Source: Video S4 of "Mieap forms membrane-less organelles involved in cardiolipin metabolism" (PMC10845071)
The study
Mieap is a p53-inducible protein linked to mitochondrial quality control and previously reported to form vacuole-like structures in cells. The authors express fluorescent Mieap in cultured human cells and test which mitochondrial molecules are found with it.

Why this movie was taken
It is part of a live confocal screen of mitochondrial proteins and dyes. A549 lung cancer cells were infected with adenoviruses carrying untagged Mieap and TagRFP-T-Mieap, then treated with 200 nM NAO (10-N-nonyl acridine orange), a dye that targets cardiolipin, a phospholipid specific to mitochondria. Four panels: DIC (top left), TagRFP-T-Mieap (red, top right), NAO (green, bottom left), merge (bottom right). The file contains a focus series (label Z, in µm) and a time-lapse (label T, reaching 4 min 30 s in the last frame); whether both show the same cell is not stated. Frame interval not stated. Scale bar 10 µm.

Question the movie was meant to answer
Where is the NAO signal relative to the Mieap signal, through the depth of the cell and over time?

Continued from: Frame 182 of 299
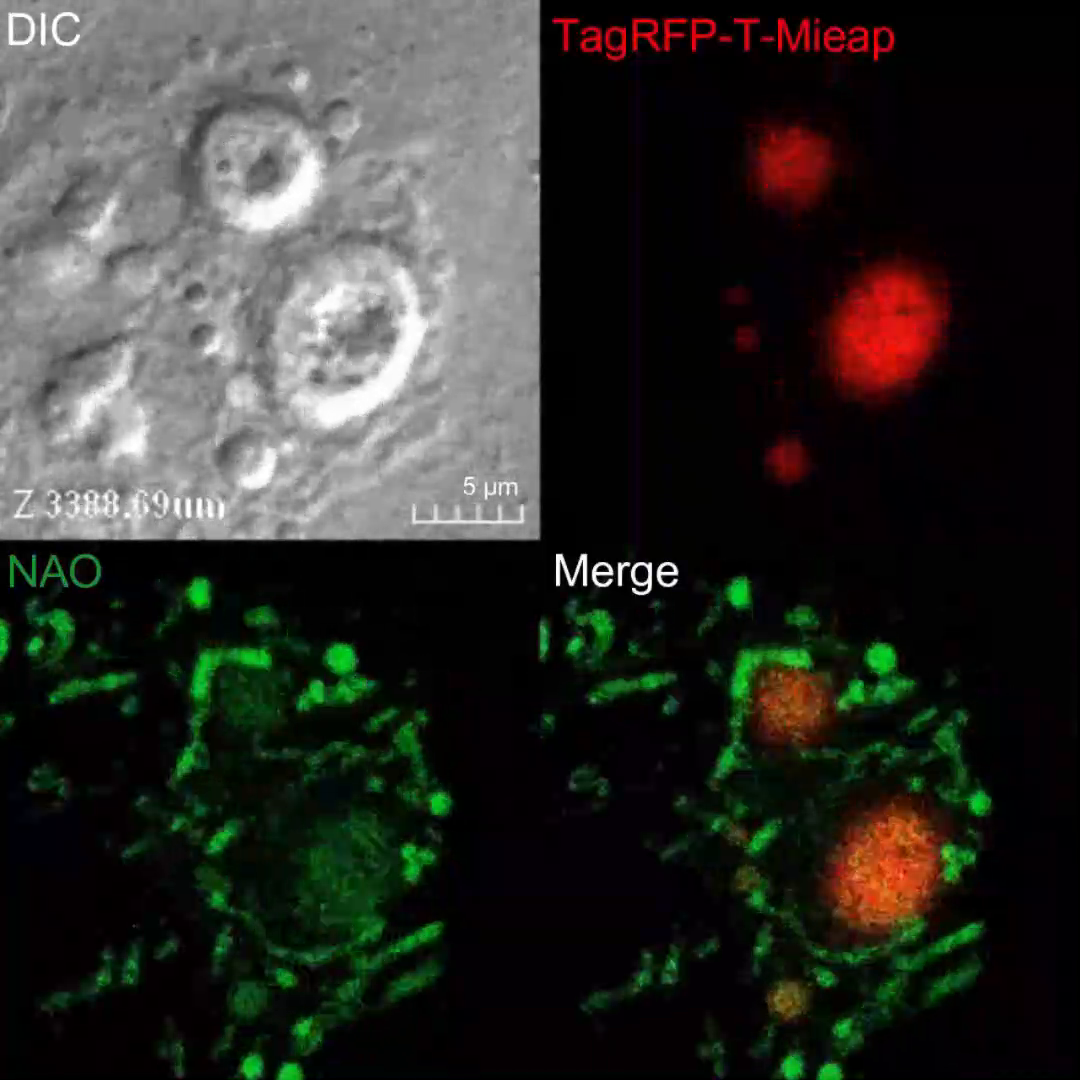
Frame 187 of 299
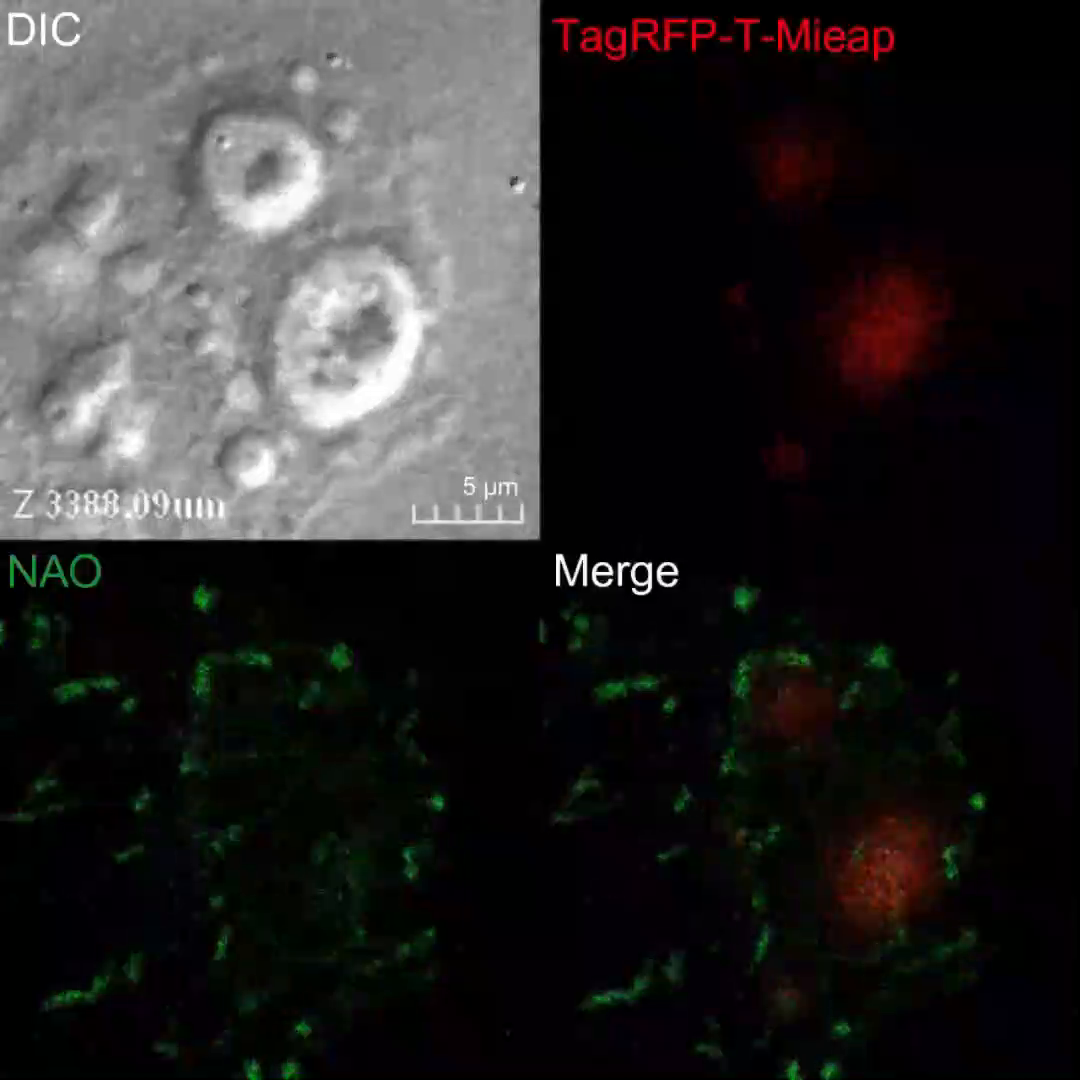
The Mieap bodies end just above the cell's lowest mitochondria, and this 0.6 µm descent passes out of their bases. Mieap dims to centred hazes without sharp edges, probably stray light from the dense phase above, while NAO drops to near background inside them. Mitochondria dim too but many stay defined. These are the planes of the first pass seen closer up, and the order again reflects depth, not lipid leaving the bodies.

The mitochondria around the bodies lie at different heights. The thin arc skirting the larger body largely disappears within the first 0.3 µm, so it probably runs nearly level around the body's lower flank. The bent mitochondrion beside the smaller body persists in place, supporting a position under that body's overhanging edge, but it does not extend beneath the centre. A looped or forked mitochondrion appears under the nucleus.

The small double-labelled body fades, while one tiny Mieap spot by the nuclear border outlasts its neighbour, either because it sits slightly deeper or because it is brighter.

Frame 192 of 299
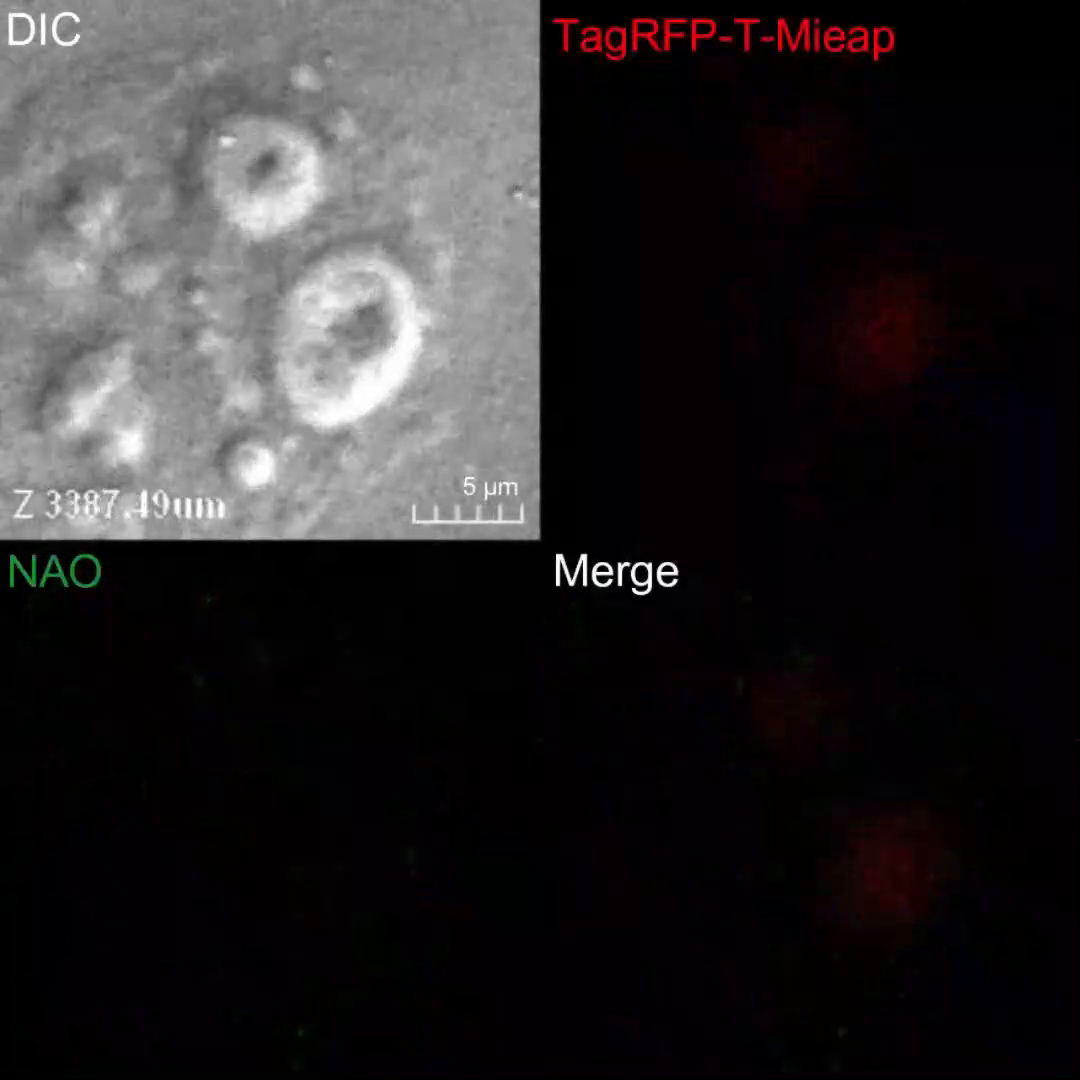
The section now leaves the cell's basal cytoplasm, so NAO nearly vanishes because there are almost no mitochondria at this level, not because they lose cardiolipin or membrane potential. The first 0.3 µm of descent removes most of them, including the looped or forked one under the nucleus. Parts of the bent mitochondrion beside the smaller body and a rod beyond the nucleus persist faintly, then drop to specks in the next 0.3 µm. This supports a shallow basal layer in which these few lie lowest, though brighter mitochondria would also stay detectable longer.

The large Mieap bodies dim more gradually and remain as edgeless hazes, as expected for stray light from thick, Mieap-rich volumes above. The tiny Mieap spot by the nuclear border fades before the small double-labelled body's haze, so how long a spot lasts depends on its size and brightness as well as its depth. With NAO near background everywhere, Mieap without NAO here is not evidence of a lipid-free base.

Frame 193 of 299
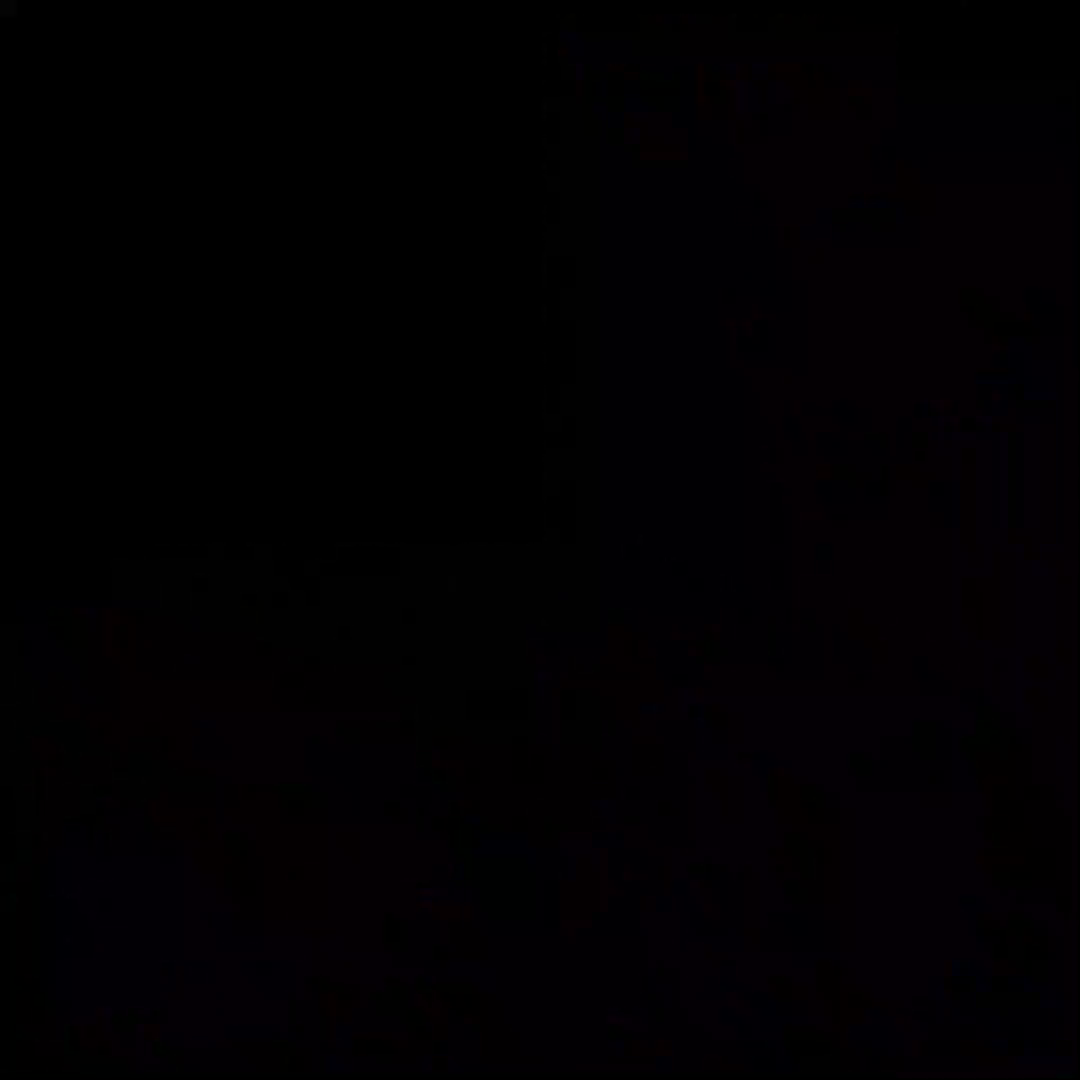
The cell shows no change here: every panel goes black at once, DIC included, which is an editing break after the enlarged focus series and not a loss of Mieap, cardiolipin or the cell itself.

That series supports Mieap bodies built as a dense phase in which NAO is present throughout but stronger toward the outside, around closed pockets lacking both signals, with brighter mitochondria alongside that show no detectable Mieap. Because it was the same set of sections enlarged, it adds detail but no independent confirmation.

Focus series cannot show behaviour. If the time-lapse follows, pockets that move, fuse or relax back to round would support a fluid interior, and NAO that stays with Mieap would point to a stable association. Mitochondria merging with a body would suggest direct delivery of lipid, but a few minutes may be too short to catch that, so its absence would say little. Mitochondria lying beside a body in a section also do not show whether the body is itself enclosed by mitochondrial membrane.

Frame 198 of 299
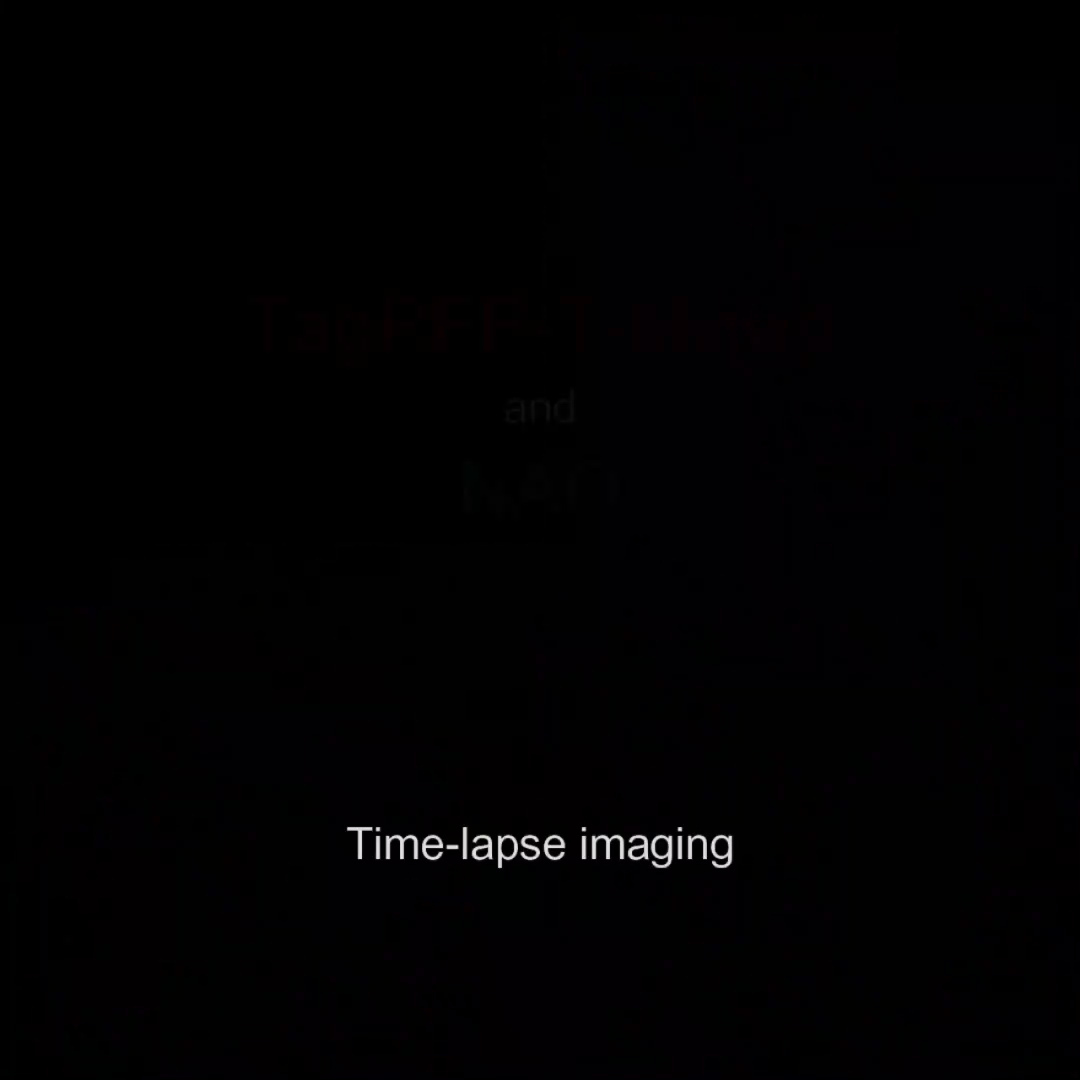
The cell itself is not shown here: a title card announces time-lapse imaging, so nothing about Mieap, NAO or the mitochondria has changed.

What changes is how the next frames can be read. If the focal plane is held fixed, movement will reflect the living cell rather than depth, although a drift of only 0.3–0.6 µm could still make mitochondria appear or vanish, as the focus series showed. A real shift should therefore move a structure sideways or reshape it while its neighbours stay sharp. Mitochondria typically move and bend within seconds to minutes, so they offer an internal sign that the cell is alive, against which the large bodies' stability can be judged. Fading of either signal would be ambiguous, because bleaching could cause it, and NAO could also redistribute if light stress lowers membrane potential. Whether this is the same cell remains to be seen.

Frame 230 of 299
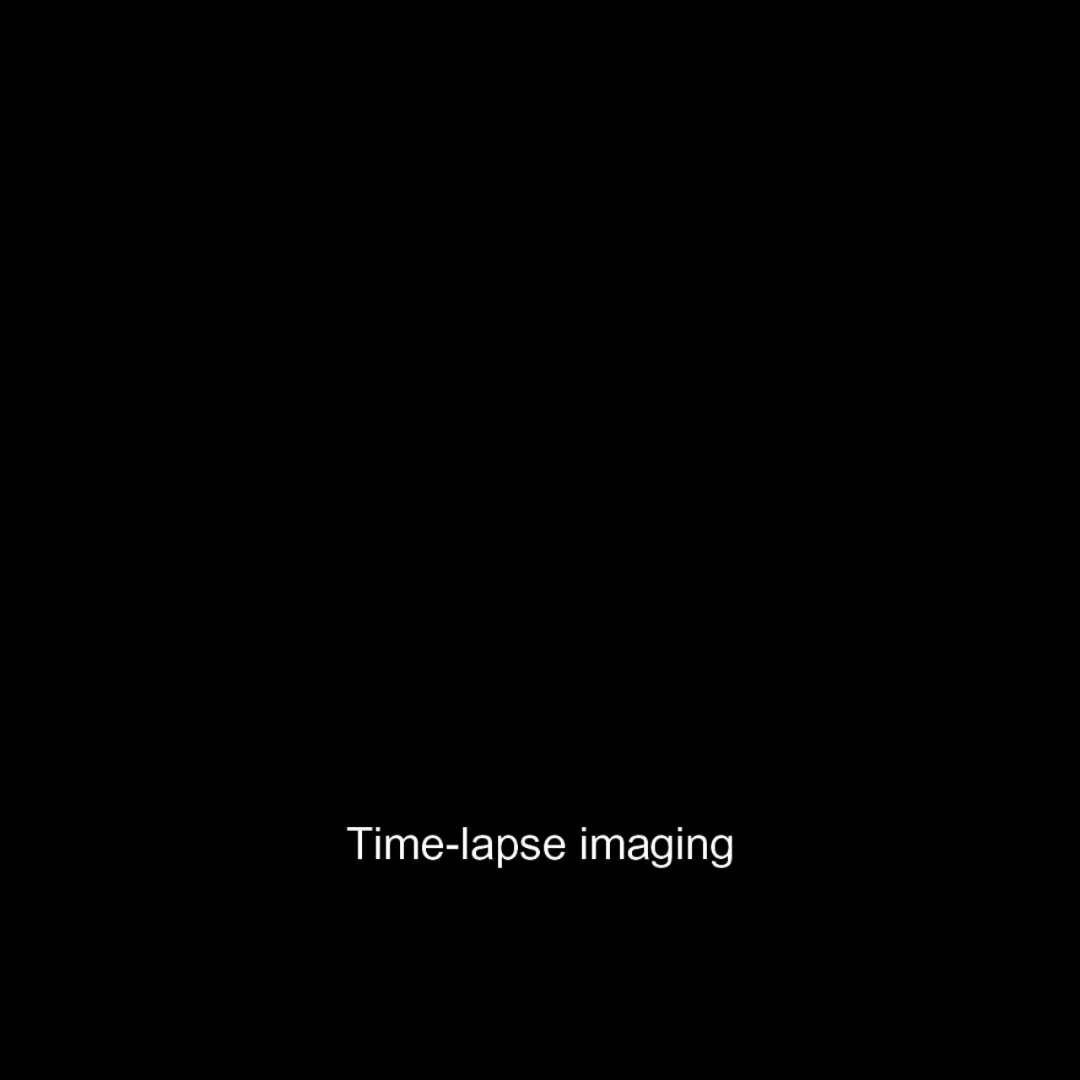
The cell is still not shown. Only title text naming Mieap and NAO appears and disappears, so this interval adds no evidence about the Mieap bodies, their lipid or the mitochondria, and its length is editing time rather than time in the cell's life.

The delay between the focus series and the time-lapse is also unknown. Even if the same cell returns, a body that has moved, or a pocket that has changed size, could reflect an unseen interval or a different focal plane. Only changes within the time-lapse, read against its own clock, can show how fast the bodies and mitochondria behave. The working picture therefore stands: Mieap-rich bodies with NAO throughout their dense phase, closed pockets lacking both, and brighter mitochondria alongside. Whether that arrangement is stable over minutes remains untested.

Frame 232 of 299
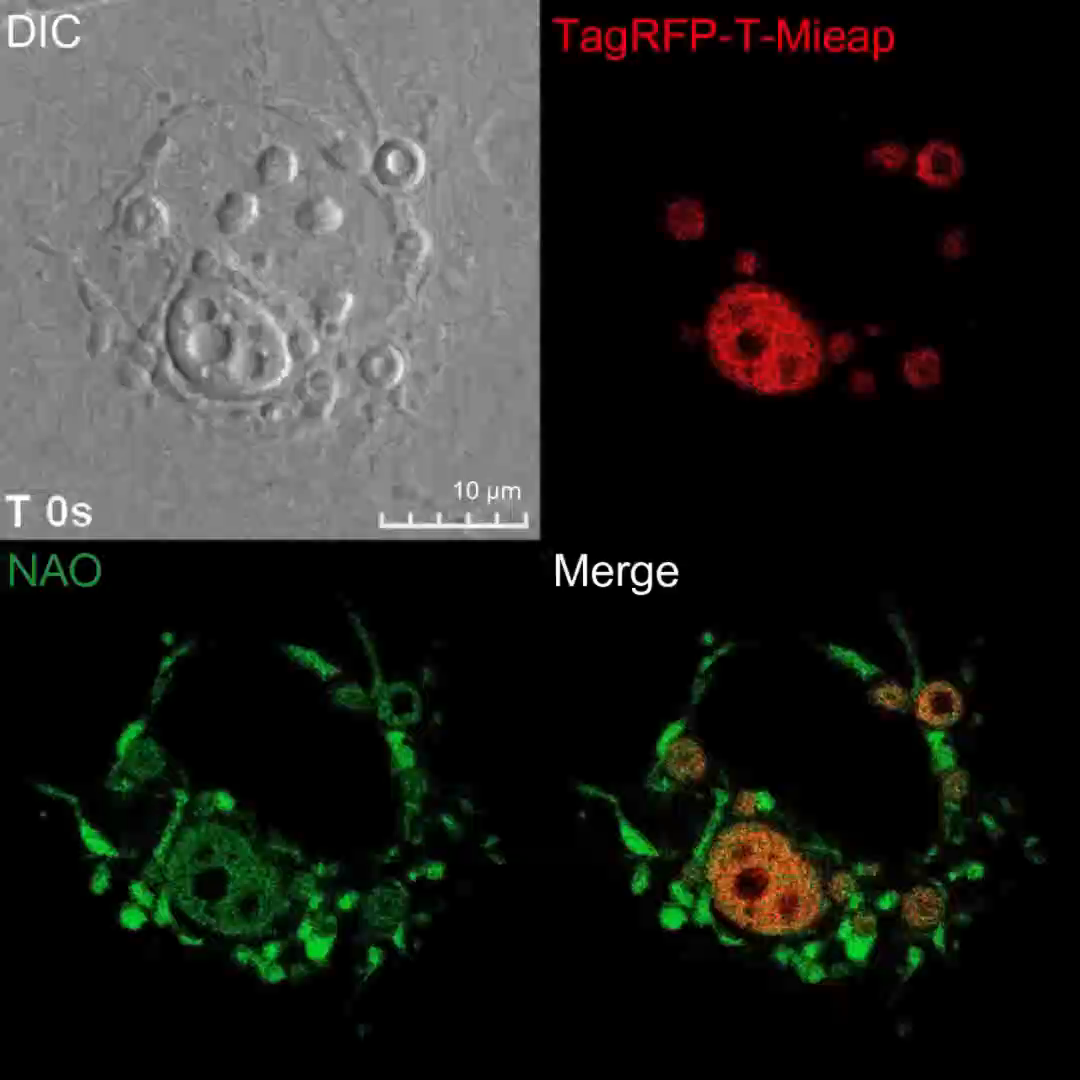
The time-lapse opens on what is probably a different A549 cell, so the Mieap–NAO association is no longer limited to one example. This cell has one ovoid body about 9 by 7 µm beside the nucleus, plus at least seven smaller ones, roughly 1–3 µm across, around the nuclear edge. Mieap and weaker, grainy NAO fill the large body together and avoid the same pockets, the largest of which is 2 µm across and matches a smooth sphere in DIC. One small body is a shell of both signals around a single central pocket, so pocket formation does not require a large body.

The large body's ovoid shape could reflect recent fusion or squeezing against the nucleus, which appears indented there and contains three probable nucleoli. Neither can be judged from one time point.

Brighter NAO-labelled mitochondria, some threadlike and others rounded, crowd the bodies and border the nucleus without detectable Mieap. One long thread runs right up to the edge of the shell-like body, where a smaller body lies close beside it and a thick NAO-labelled rod lies against the other side. Mitochondria and bodies therefore touch at the resolution of this image, and continuity between them is possible. This is time zero, so no behaviour is visible yet.

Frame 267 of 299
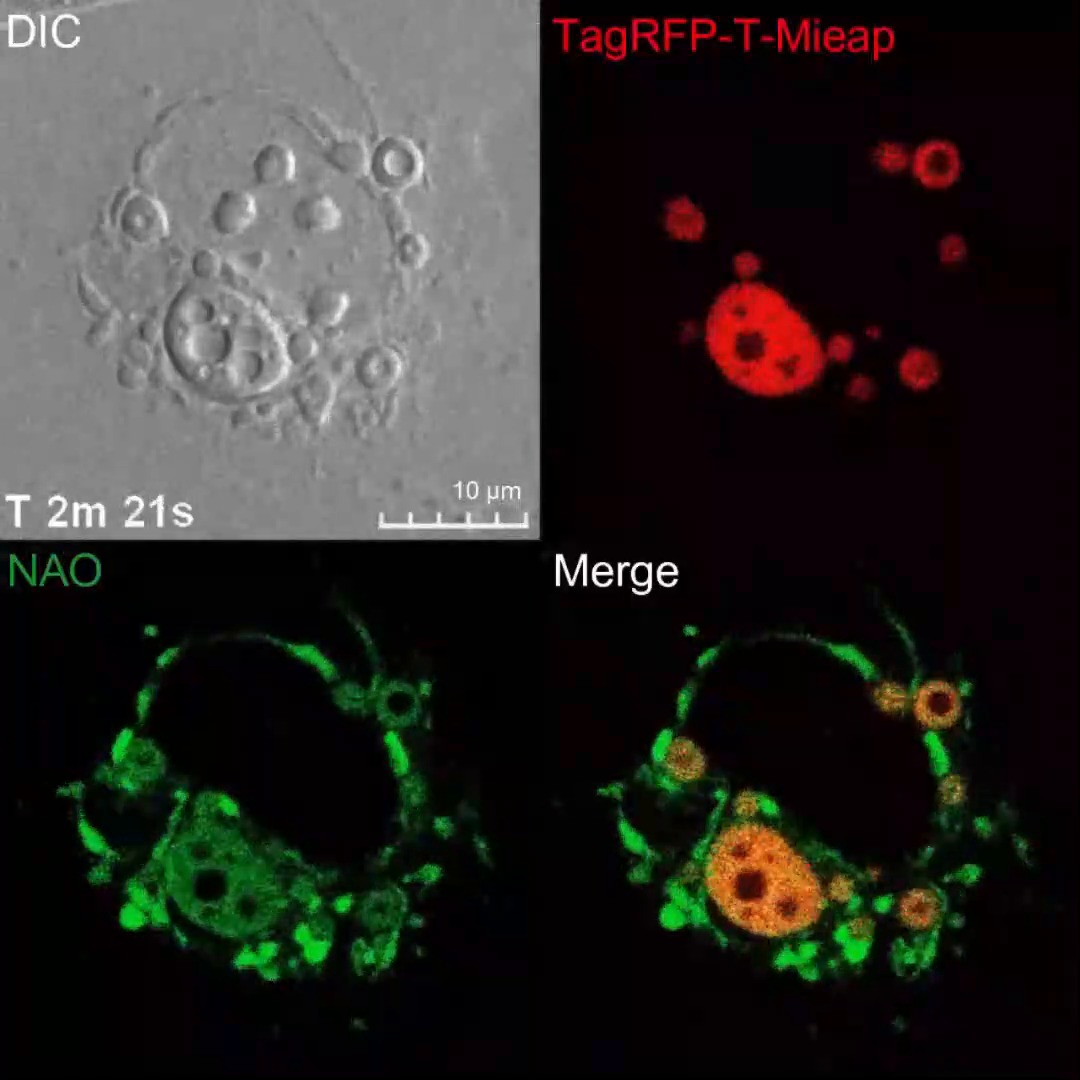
The Mieap bodies hold their organisation for 2 min 21 s while the mitochondria beside them move, so NAO's association with Mieap is stable on this timescale. The large body keeps its ovoid outline and main pockets, and the shell-like body keeps its central cavity, the small body close beside it and the NAO-labelled thread that meets its edge. Small bodies next to others do not fuse. A freely flowing droplet might round up or merge, so the dense phase is probably viscous, constrained by the nucleus or kept from contact; gel-like material also remains possible.

The mitochondria are livelier. An outlying thread joined to a thicker rod lasts for more than a minute, then separates from the rod and shrinks to a short fragment. This could be fission and retraction, or part of it leaving the plane. A curved mitochondrion also comes to wrap one side of a small body. Thin links that appear along the far nuclear border probably reflect slight focus drift, because the nuclear edge sharpens there in DIC too. No mitochondrion visibly merges with a body or gains Mieap.

Mieap and NAO both brighten in the large body by about 30%, leaving their ratio almost unchanged, and NAO brightens outside the bodies too. A small focus or detection change fits better than recruitment of either one.

